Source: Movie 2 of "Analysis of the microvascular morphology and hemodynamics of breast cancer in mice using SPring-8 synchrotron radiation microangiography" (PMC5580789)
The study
The authors use synchrotron X-ray angiography to image small blood vessels and measure blood flow in anaesthetised, ventilated mice, in normal mammary fat pads and in human breast cancer (MDAMB231) xenografts grown in the mammary fat pad. Some tumors overexpress NOTCH4 or were treated with eribulin.

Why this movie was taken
It is the tumor example, paired with a movie of normal tissue. The caption does not say which tumor type or treatment it shows. An iodine contrast agent (0.15 ml bolus) is injected through an arterial catheter, starting about 1 s after recording begins; ventilation is briefly paused. X-rays at 33.2 keV are strongly absorbed by iodine, so contrast-filled vessels appear dark; a pre-injection background appears to have been subtracted. A wire 50 µm in diameter outlines the study area. Single greyscale panel, 50 frames per second for 10 s, field stated as 5 mm x 5 mm; no printed clock or scale bar.

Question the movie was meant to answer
What do the vessels of the tumor look like, and how does the contrast agent pass through them over time?

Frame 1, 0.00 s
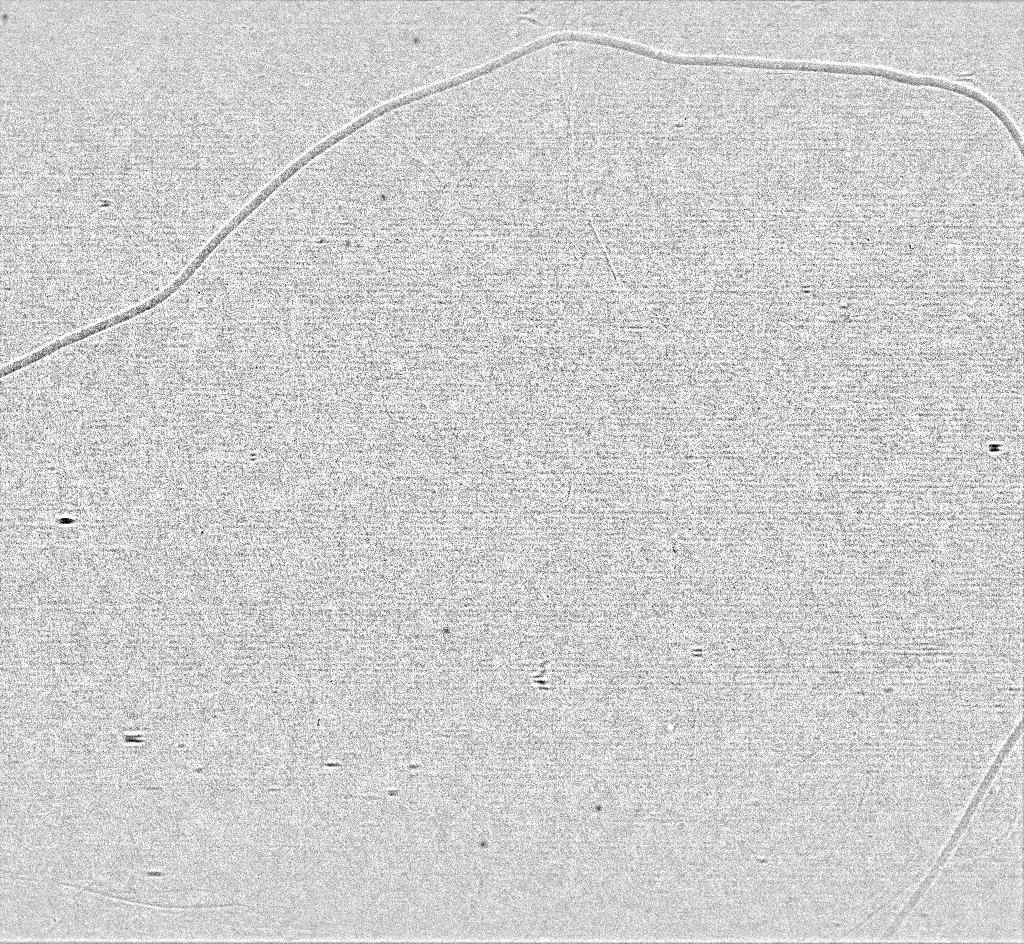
This is a human breast cancer xenograft (MDAMB231) growing in the mammary fat pad of a living mouse and fed entirely by host blood vessels. Feeding arteries branch into arterioles and capillaries, where oxygen and nutrients leave the blood, and veins drain it away. Tumor cells, often hypoxic, secrete factors such as VEGF that make the host endothelium sprout. In other tumors, the resulting vessels are typically tortuous, irregular in calibre, leaky and unevenly perfused, because pericyte cover and the artery-to-vein hierarchy mature poorly. NOTCH4 signalling in endothelium and eribulin treatment can both alter such networks, but which tumor this is remains unstated.

The iodine bolus will probe that plumbing: it travels with the plasma, so the order, speed and completeness of filling should report which vessels are connected to arterial supply and how fast blood crosses them.

For now the tumor is in its pre-contrast state. Blood is presumably flowing, but without iodine it absorbs X-rays much as the surrounding tissue does, so no vascular tree stands out inside the wire-outlined area. The absence of visible vessels therefore says nothing about how vascular the tumor is; the few faint thin lines near the upper wire cannot be taken as perfused vessels.

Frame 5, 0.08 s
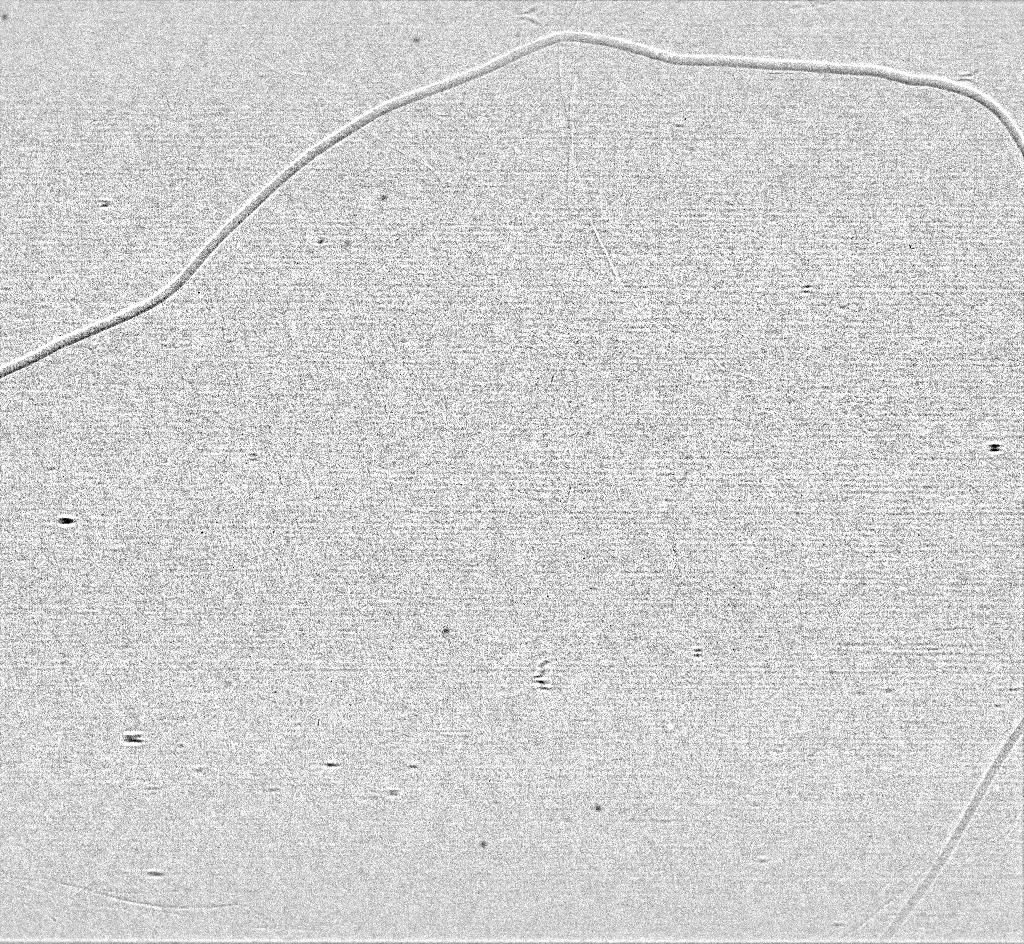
The tumor's circulation is still unlabelled: no vessel inside the wire darkens across these 0.08 s, as expected about a second before the bolus is due. This is less than one heartbeat for a typical anaesthetised mouse (roughly 0.1 to 0.2 s), so blood has probably moved only a short way through the tumor's vessels, and without iodine that movement cannot be seen.

The thin lines below the upper wire persist but stay brighter than the tissue around them, the opposite of what iodine-filled blood would produce. They are more likely edges of hair or tissue folds left by imperfect background subtraction. The wire's edges also shift slightly in shading from frame to frame, which suggests the tissue is moving by a tiny amount, perhaps with the heartbeat. Such motion can mimic faint vessels, so real filling should appear as darkening that lasts and spreads along a branching path.

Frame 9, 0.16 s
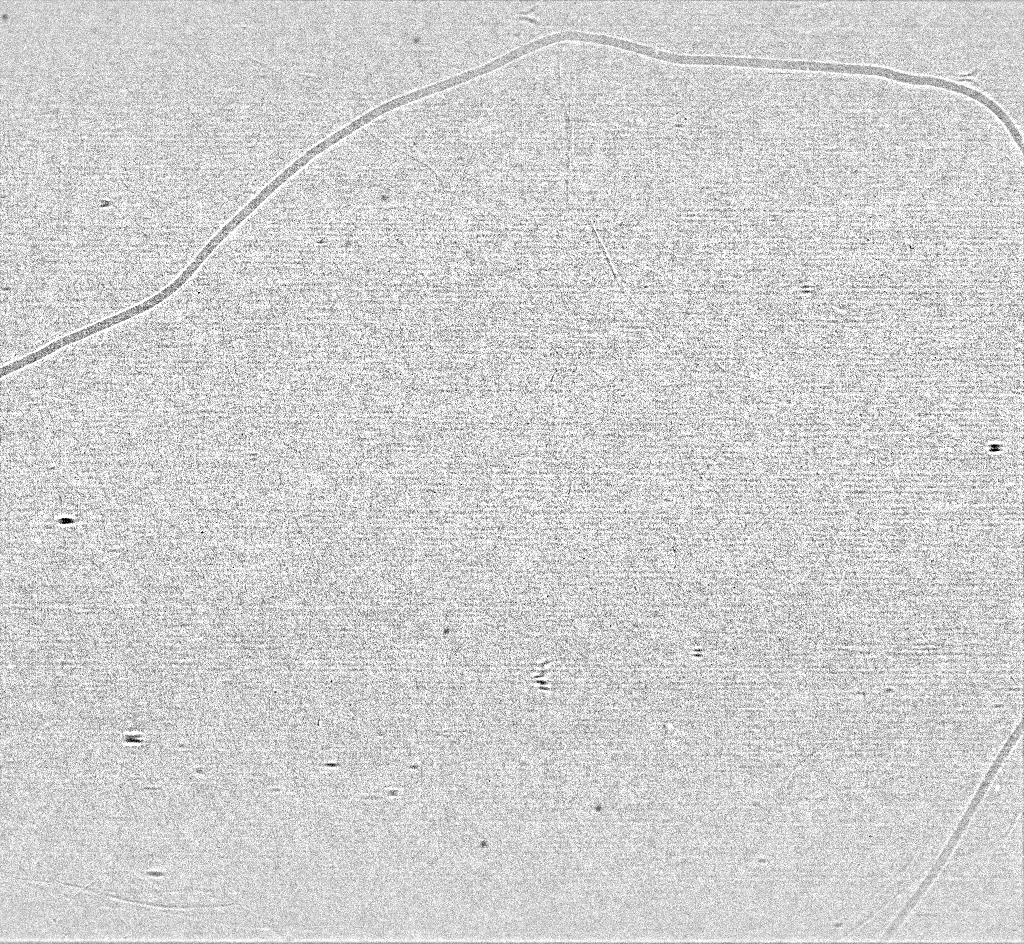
The tumor's vessels still carry only iodine-free blood: no branching path darkens inside the wire, and the faint specks in the tumor's middle come and go from frame to frame like noise. This is expected with the injection still about 0.8 s away, so arterial supply and transit remain untested.

The tissue does seem to be moving slightly. The wire's shading changes from one-sided to nearly even, and the slanted thin line below it, which I described as staying brighter than the tissue, now has a distinct dark edge. Because its contrast changes along with the wire's, small displacement against the subtracted background explains this better than blood filling. The heartbeat is a plausible driver, since each arterial pulse can nudge soft tissue, but 0.08 s is too short to show a rhythm, and residual breathing or settling could do the same.

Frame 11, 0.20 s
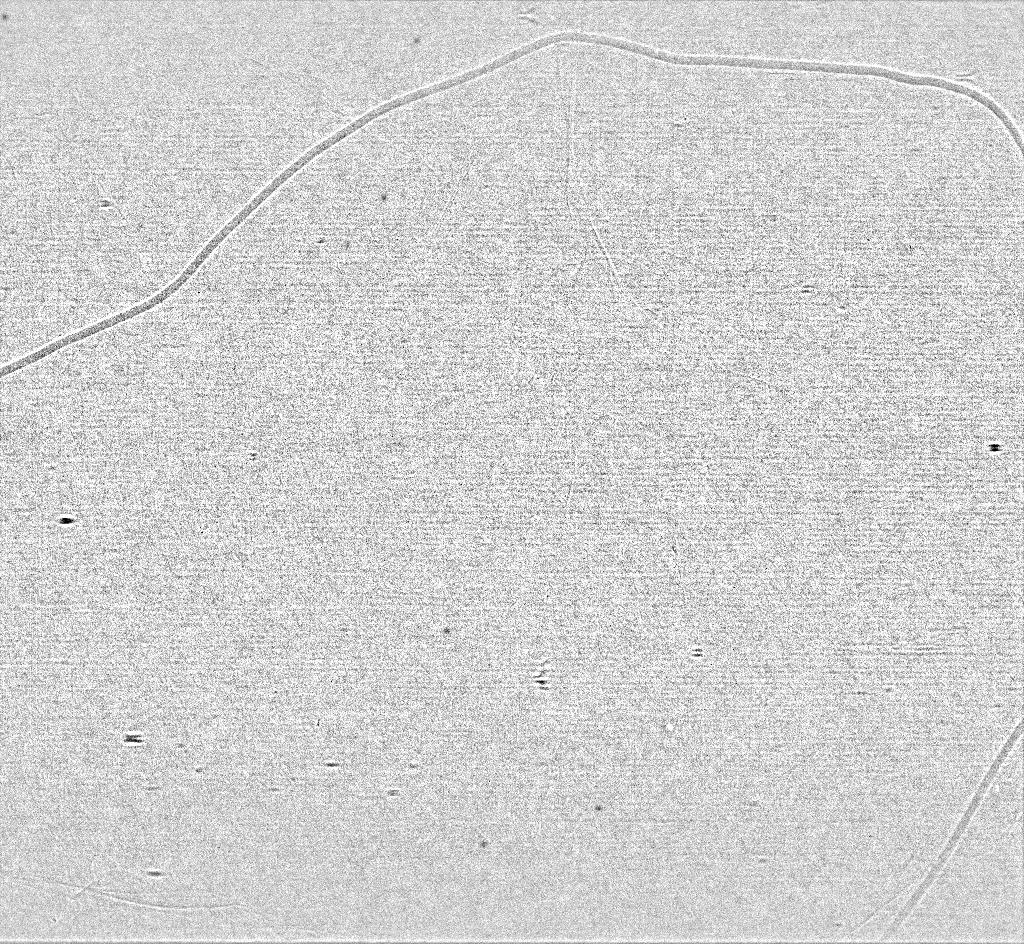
The tumor's blood still carries no iodine, and no branching path darkens inside the wire, as expected with the injection about 0.8 s away. Vessel connections and transit remain untested.

The tissue seems to have shifted again rather than settled. The wire stays nearly even in shading at 0.18 s, then regains a bright rim along its upper side by 0.20 s, while the slanted line below it loses most of its dark edge and looks bright again. That reversal strengthens the case for displacement: an iodine-filled vessel would be expected to stay dark or deepen as the bolus passed, not fade within 0.04 s together with the wire.

A back-and-forth nudge on this timescale suits the arterial pulse of an anaesthetised mouse better than one-way settling, and a breath would probably be slower. One return is not yet a rhythm, though, so the heartbeat remains a probable driver, not a demonstrated one.

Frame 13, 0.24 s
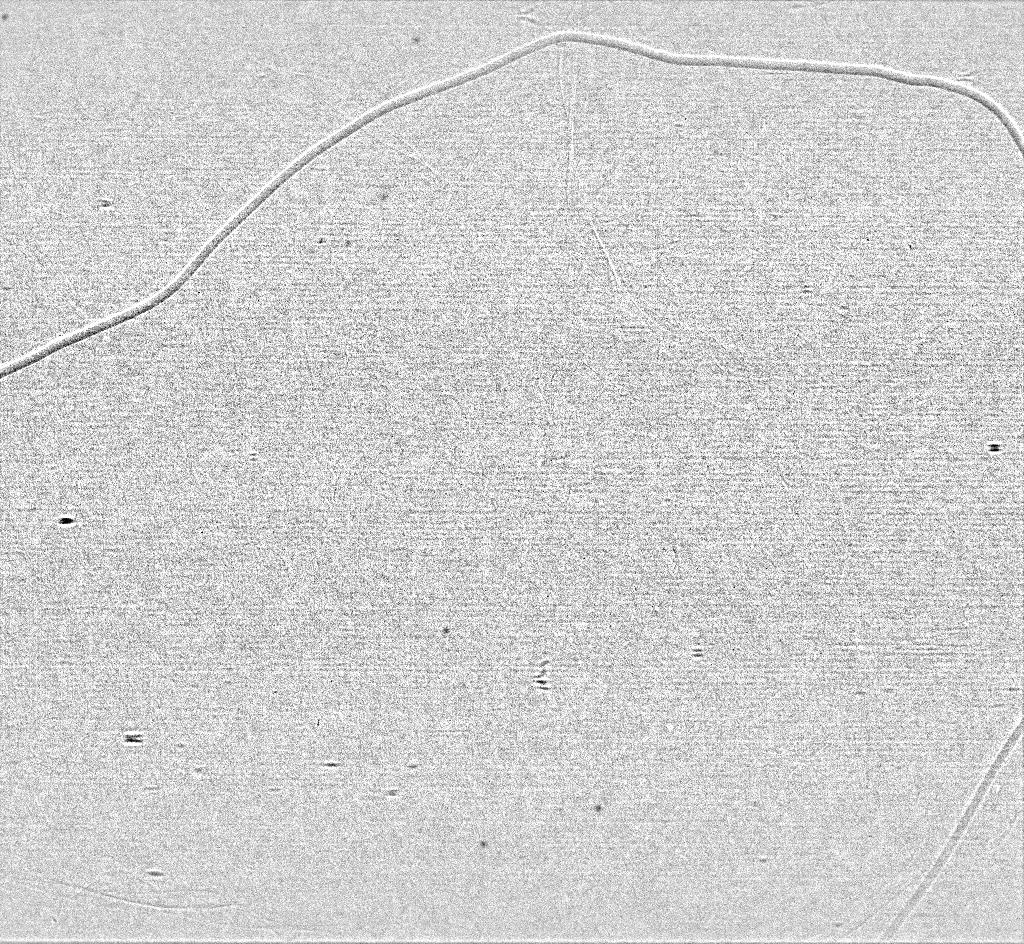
The tumor tissue is still being nudged while its blood remains free of iodine. No branching path darkens inside the wire, so arterial supply and transit stay untested about 0.8 s before the injection.

The displacement grows through this interval: the wire's bright upper rim and dark lower edge sharpen from 0.20 to 0.24 s. If the wire absorbs more than the tissue, it has probably moved slightly inward, toward the outlined area, relative to the subtracted background. The thin lines below it strengthen at the same time, and the slanted one seems to extend a little, but they stay mostly bright. Stationary structures such as hair or skin folds, shifted with the tissue, explain this better than flow.

The shading has now gone from one-sided to nearly even and back within roughly 0.16 s, which fits a mouse heartbeat. That is only one swing, so residual breathing motion is not excluded.

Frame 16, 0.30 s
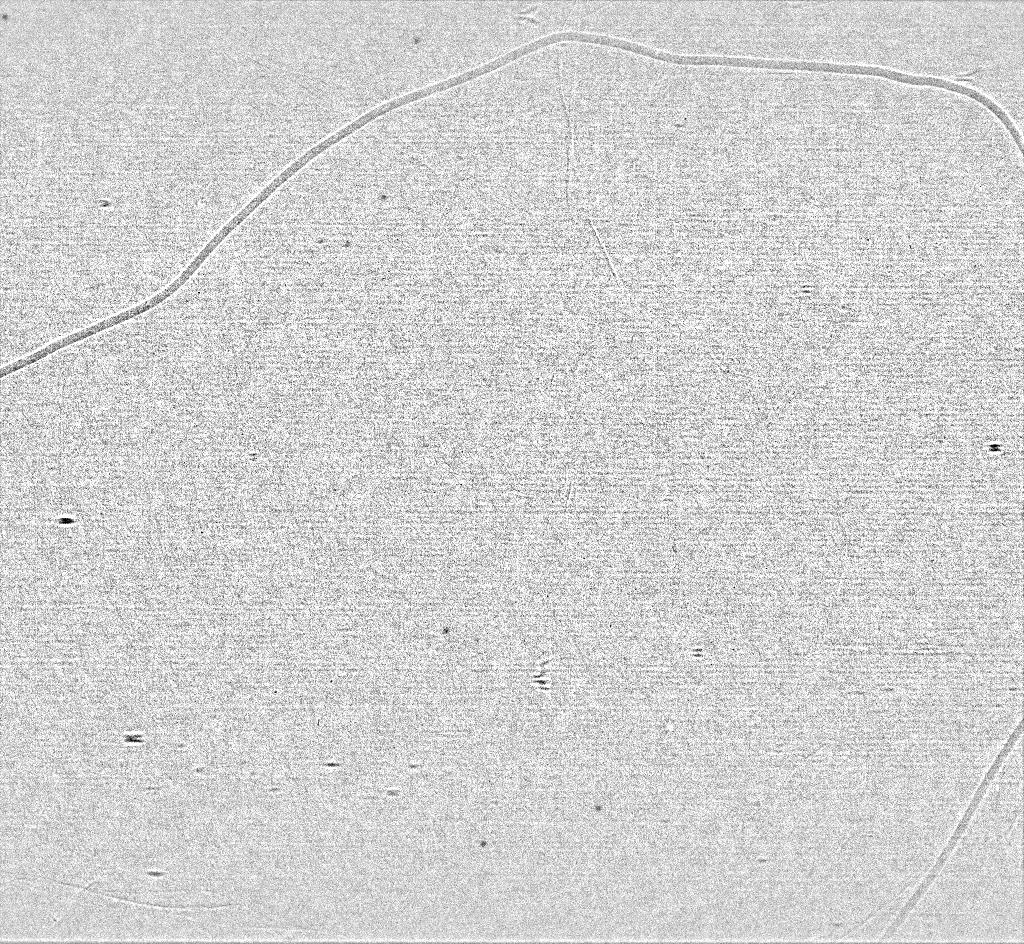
The tumor tissue swings back in this interval, while its blood still carries no visible iodine. From 0.24 to 0.30 s the wire loses its one-sided shading, most of the change coming between 0.26 and 0.28 s, and ends as a nearly even band. The slanted line beneath it regains a dark edge, as it did near 0.16 s. Because the line changes together with the wire again, displacement remains a better explanation than filling.

The wire has now been furthest inward at about 0.06 s and again at about 0.25 s, with an outward extreme between them at 0.16 to 0.18 s. That makes one cycle close to 0.2 s, or about 300 beats per minute, plausible for an anaesthetised mouse and much faster than usual ventilation. This strengthens the case for an arterial pulse nudging the tissue, though more cycles are needed. Such motion indicates a beating heart, not how well the tumor is perfused. No branching path darkens, so that remains untested about 0.7 s before the injection.

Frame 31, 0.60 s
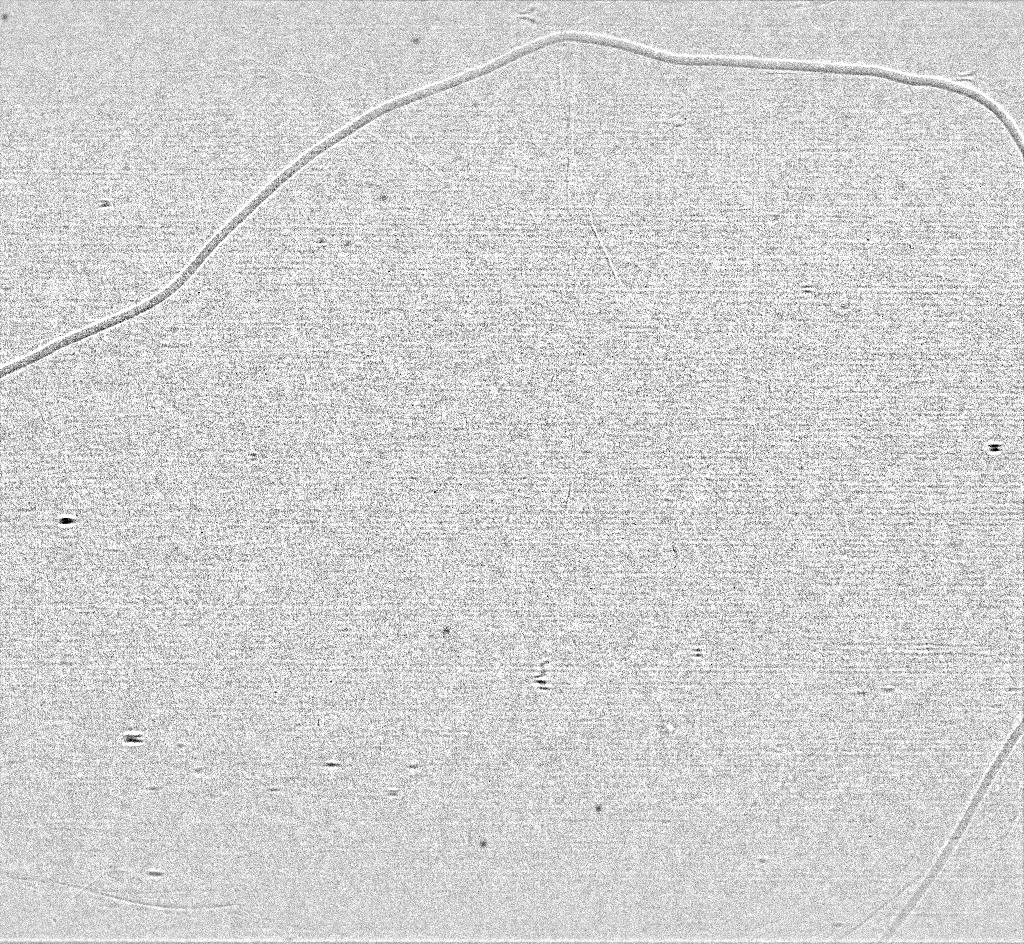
The tumor's blood is still free of visible iodine, as expected about 0.4 s before the injection, so its vascular supply remains untested. The tissue keeps being nudged back and forth. The wire is nearly even at 0.30 and 0.36 s, develops its strongest bright-and-dark edging near 0.44 to 0.46 s, softens at 0.50 s, is nearly even again at 0.56 s, then becomes one-sided once more by 0.60 s. Thin bright lines inside the wire and near the lower edge strengthen and fade along with this motion, so they still look like displaced hair or folds rather than filling vessels.

The inward displacements near 0.25 and 0.46 s, with outward extremes near 0.35 and 0.57 s, repeat the cycle of roughly 0.2 s, or about 300 beats per minute. That rate is plausible for an anaesthetised mouse. The repeated return makes one-way settling unlikely and leaves the heartbeat the probable driver.

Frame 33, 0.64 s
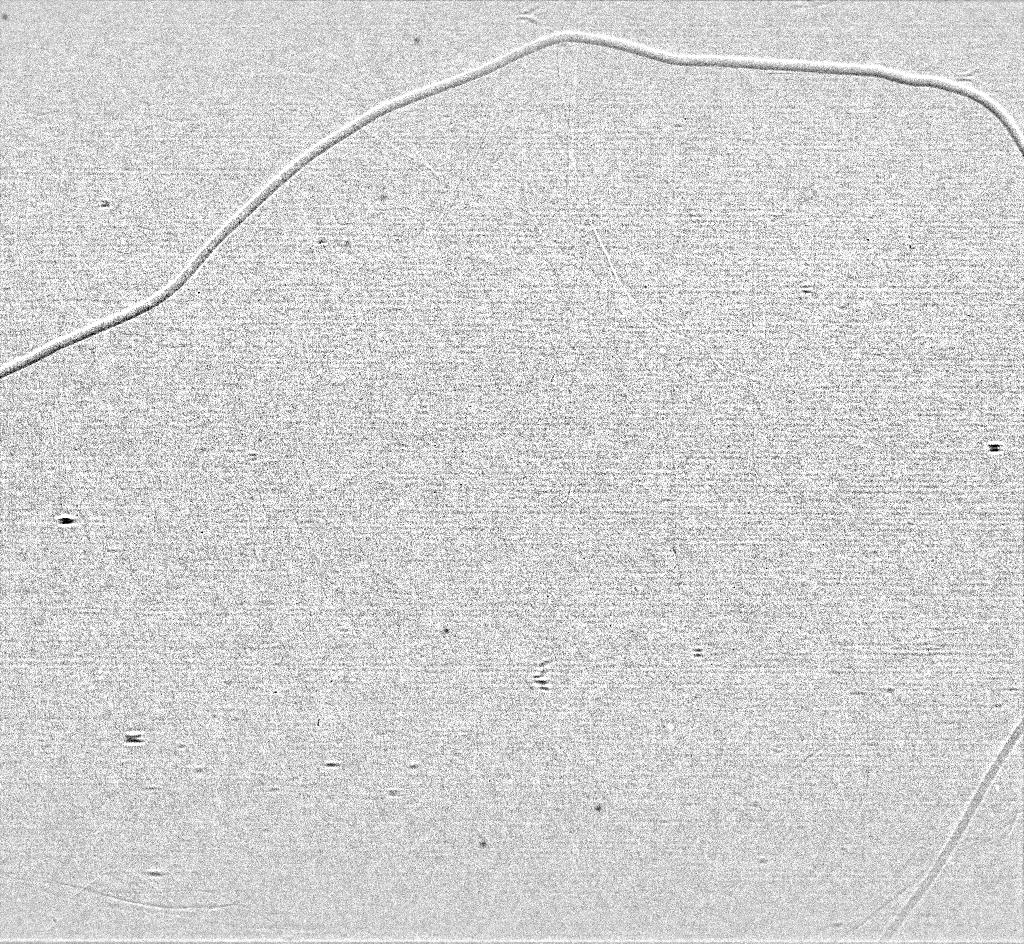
The tumor tissue enters another displaced phase while its blood still shows no iodine, about 0.4 s before the injection. From 0.60 to 0.64 s the wire's bright outer rim and dark inner edge strengthen steadily, most clearly along its left stretch, and the slanted line beneath it becomes longer and more distinct but stays mostly bright. This again fits stationary structures being carried by moving tissue rather than vessels filling.

Strong displacement has now appeared near 0.24, 0.44 and 0.64 s. That even spacing supports the 0.2 s cycle, about 300 beats per minute, slow but plausible for a mouse under anaesthesia. The true peak may still lie ahead, and fast mechanical ventilation is not strictly excluded. The lower-right wire changes less, so the motion may be uneven or mostly along that segment. No branching path darkens, so perfusion remains untested.

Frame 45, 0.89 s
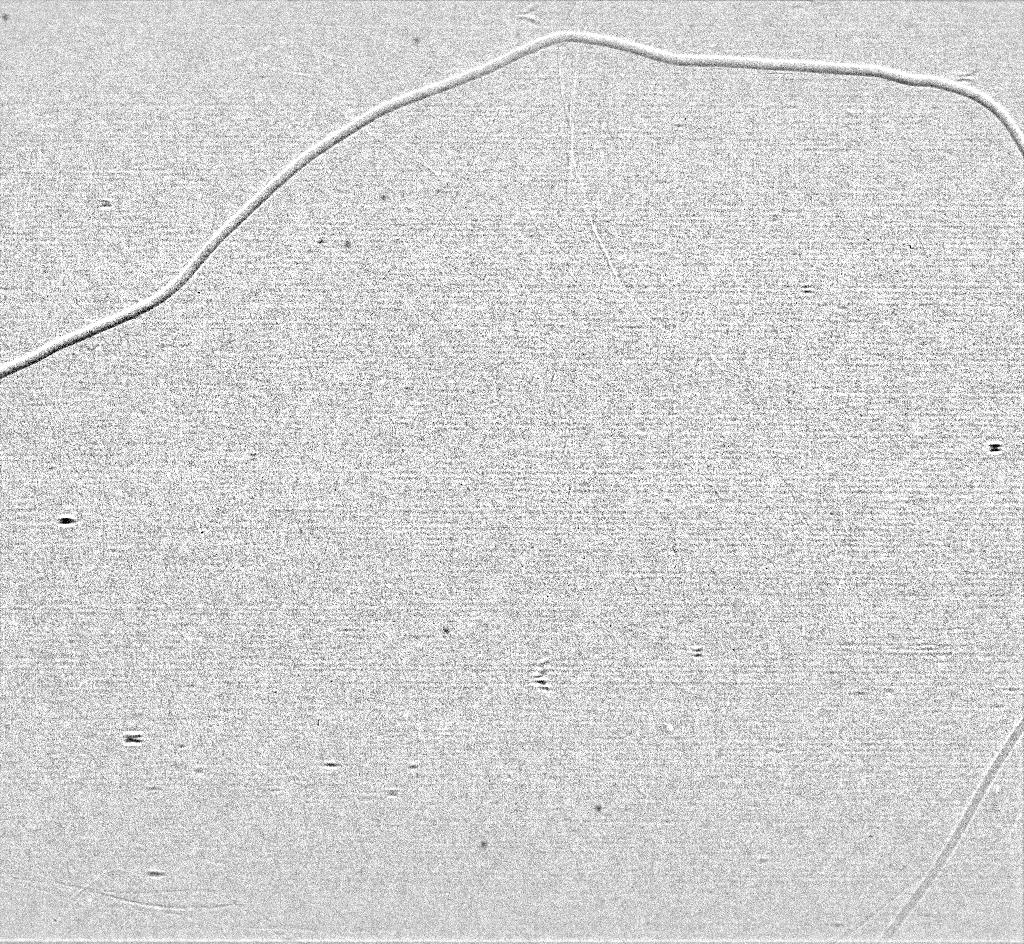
The tumor tissue completes another back-and-forth cycle while its blood still carries no visible iodine, about 0.1 s before the bolus is due. The wire's one-sided shading fades after 0.64 s to an even band by 0.76 s, returns at 0.80 s, is strongest near 0.85 s and eases slightly by 0.89 s. Peak displacement therefore did not lie much beyond 0.64 s, as I had allowed.

Displaced phases near 0.24, 0.44, 0.64 and 0.85 s make the 0.2 s period fairly secure. About 300 cycles per minute suits an anaesthetised mouse's heart and is faster than usual ventilation, so the arterial pulse is the likely driver, though no ECG confirms it.

The slanted line turns dark at 0.76 s and is mostly bright again by 0.85 s, following this motion rather than filling with iodine. Arterial supply and transit through the tumor remain untested.

